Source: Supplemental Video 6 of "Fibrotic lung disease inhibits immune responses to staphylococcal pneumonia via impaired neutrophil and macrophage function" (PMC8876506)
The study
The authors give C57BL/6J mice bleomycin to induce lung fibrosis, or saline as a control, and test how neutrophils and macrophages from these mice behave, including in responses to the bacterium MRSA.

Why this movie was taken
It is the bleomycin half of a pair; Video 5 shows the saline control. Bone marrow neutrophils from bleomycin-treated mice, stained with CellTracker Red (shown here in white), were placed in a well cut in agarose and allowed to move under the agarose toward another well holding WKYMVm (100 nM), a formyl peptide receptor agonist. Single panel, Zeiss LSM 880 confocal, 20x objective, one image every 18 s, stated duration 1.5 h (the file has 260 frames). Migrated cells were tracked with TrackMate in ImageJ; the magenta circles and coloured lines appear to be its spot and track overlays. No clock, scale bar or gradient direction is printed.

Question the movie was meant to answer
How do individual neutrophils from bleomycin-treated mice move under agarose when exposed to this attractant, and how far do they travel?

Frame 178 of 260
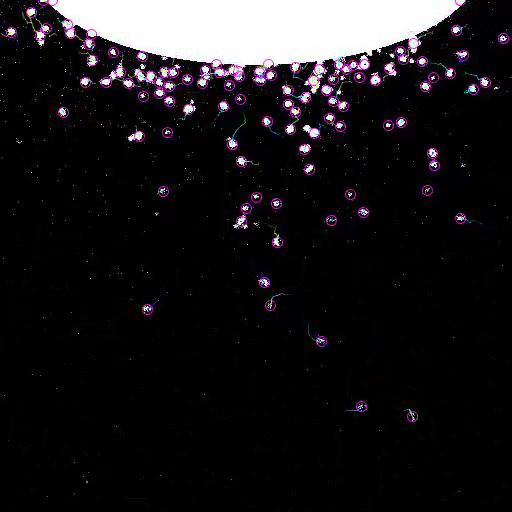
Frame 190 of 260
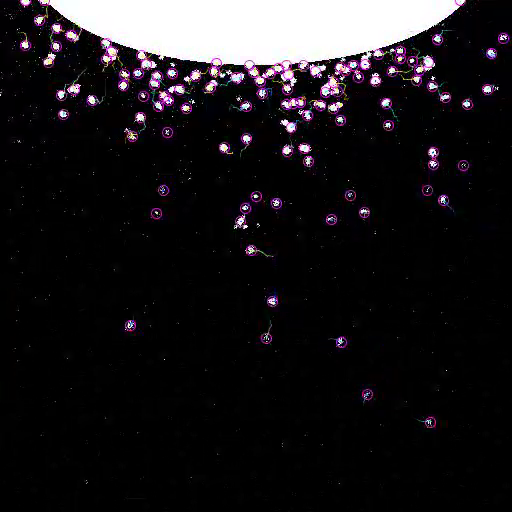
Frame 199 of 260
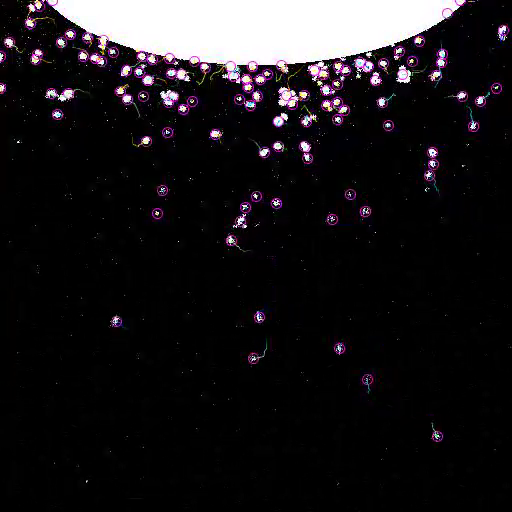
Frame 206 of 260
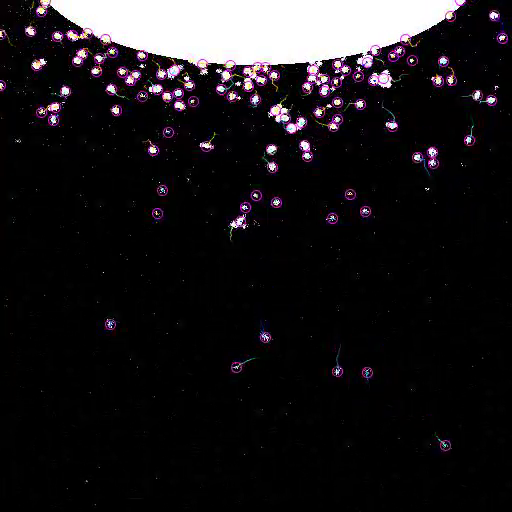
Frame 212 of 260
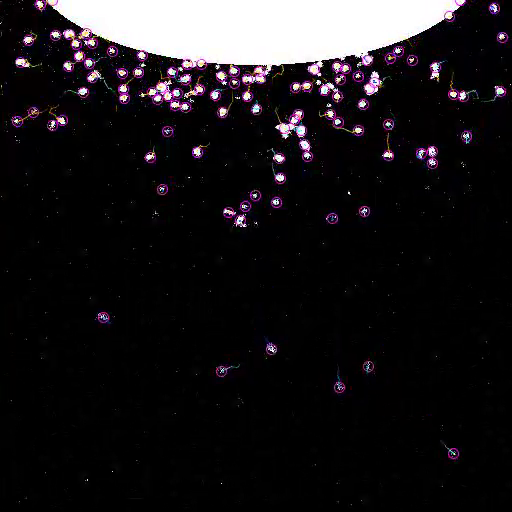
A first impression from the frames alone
The deep gel receives no new lasting recruits in the last third of the movie, and the early cohort detaches. Seen: by about frames 186-190 six neutrophils are deep in the gel, and the same number can be accounted for at frame 260, one barely detectable. Over those roughly 21-22 min the rim region fills with motile cells, yet none visibly joins the six. The cell that slips just past the central still cluster returns to it, and the space between still band and deep cohort stays almost empty. Inference: there may be an early responder subset, a gradient flattened near the well by receptor uptake or peptide breakdown in the crowd, desensitization of late cells, or a physical limit at the band where the gel is more tightly seated. A simple alternative is that late leavers had too little time, given slow net progress. Average travel distance may therefore describe a small early cohort rather than the population.

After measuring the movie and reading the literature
Few fibrosis-mouse neutrophils run far ahead; others lag
In this one movie six neutrophils ran far into the gel and no others joined them for good; four of the six were already well ahead at the first frame and near-rim cells advanced slowly both early and late, but whether late cells also turn back at the outer band cannot be settled from so few cells.

What was asked. Does the deep gel in the bleomycin movie stop gaining neutrophils, and does that mean late cells differ?

What is there. The count is right for this one field. Objects deeper than 180 px number seven or eight around frames 150-180, settle at six, and 6 of 6 can be found at the end, one barely. Outward crossings of 180 px after frame 220 are 0, against 10 in saline. Two cells went in and came back. Meanwhile the zone at 60-100 px roughly doubles.

What the description misses. 4 of the 6 were already 106-160 px out at frame 1; 2 of 6 came from the near-rim crowd. The white edge is probably a drawn or saturated boundary, so true exit times cannot be read (inference).

Why no recruits. The reader's refuting test gives a split answer. Near the rim, late leavers do no worse than early ones 45 frames after crossing 40, 60 or 80 px. In the outer band they may: late motile cells there drift inward, 2 of 7 outward against 8 of 14 early, p=0.07. Saline slows in that band too. Resampled near-rim motion predicts almost no arrivals, and saline motion predicts about five. But the same memoryless model expects only 0.06 of the 2 near-rim entrants that did get in, so it is weak evidence. I hold head start, slow followers and a roughly 78 min recording (260 frames at 18 s) as the likeliest account, at about 60%. The cause is untested: neither gradient nor gel height was imaged.

Other movies. 0 of 3 front-side movies repeat the stall. Saline Video 5 crosses 180 px 3, 8, 8 and 10 times in successive windows from frame 100. Bleomycin Video 2's 450-600 px column bin rises from 1 at frame 150 to 54 at 300 and 78 at 420, then flattens (72, 70). Back-side Videos 3 and 4 show little spread.

What remains. Deep cells are straighter and more outward than near-rim cells, unlike saline. This resembles directed leaders and undirected followers in PMC4794234. But it is 8 tracks, self-selected, p=0.08, and crowding does not predict progress.

Source paper. Figure 6D-F and Supplemental Table 1 report fewer cells, shorter distance and lower directionality, not recruitment over time. In this field most of the farthest cells started ahead; how much that affects the published averages cannot be told.

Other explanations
1. Something changes for late cells at the outer band (gradient flattened by uptake or breakdown, or desensitization): about 20% as main cause, not excluded. For: point (d). Against: no decline nearer the rim (p 0.08-0.75, direction favouring late cells at +45 frames); local crowding does not predict outward progress (rho 0.03, p 0.77 at d 20-60; -0.12, p 0.28 at d 60-110). Saline also slows with time in the band (40.4 to 16.0 px per 20 frames, p=0.015), so a decline there is not specific to bleomycin. Gradient not imaged.

2. Early-responder subset: about 15%. For: deep cells are straighter (0.78 against 0.50-0.56) and more outward; 2 of 6 left the crowd although average motion predicts 0.06. Against: 4 of 6 had a head start; path speed is equal (2.27 against 2.26-2.43 px/frame); deep cells are selected for outward movement.

3. Physical limit at the still band: about 5%. Motile cells at d 140-180 in frames 110-150 moved at 2.65 px/frame, outward index 0.64, and two cells crossed back. A limit that appears only late is not excluded. The unmoving spots may be dead or stuck (inference).

4. Dye loss hiding deep recruits: unlikely. 6 of 6 deep cells were recovered, and the same detector finds 13-21 deep objects late in Video 5, at least two of them static.

5. Edge artefact: the white region is a smooth constant conic, probably drawn or saturated (inference), so distance and exit times refer to that edge, not to the true well.

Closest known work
PMC4794234 (opened, passages read) is the nearest: Dictyostelium under agarose in uniform folate; only leading cells are directed, followers are undirected and left behind. Same: directed front, weakly directed rear. Differs: different organism and attractant set-up, a dense front wave rather than 6 scattered cells, and saline controls here lack the split.
PMC8876506 (source, opened): reduced number, distance and directionality; no time-resolved recruitment.
PMC8033042 (not opened, abstract opening): under-agarose video microscopy separating chemokinesis from chemotaxis in T and dendritic cells.
PMC7370174 (not opened, abstract opening): neutrophil chemotaxis and GRK2 in bleomycin fibrosis.
Left as new: only the count that 4 of 6 far travellers in one field had a head start, and an unproven deep/near split.

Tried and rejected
Local crowding as the brake: no correlation in either movie.
General late decline near the rim: not seen at d 40-80 (also 17, 26). A decline in the outer band is suggested, not rejected.
Permanent barrier at the band: cells crossed it in frames 110-150.
Loss of dim deep cells: 6 of 6 recovered.
Repeated frames: none, smallest frame-to-frame difference 4.0 grey levels; the region counts in a check used the wrong axis and were discarded.
Memoryless resampling as proof: rejected, because it predicts 0.06 of the 2 observed near-rim entrants, although with saline steps it does predict arrivals.

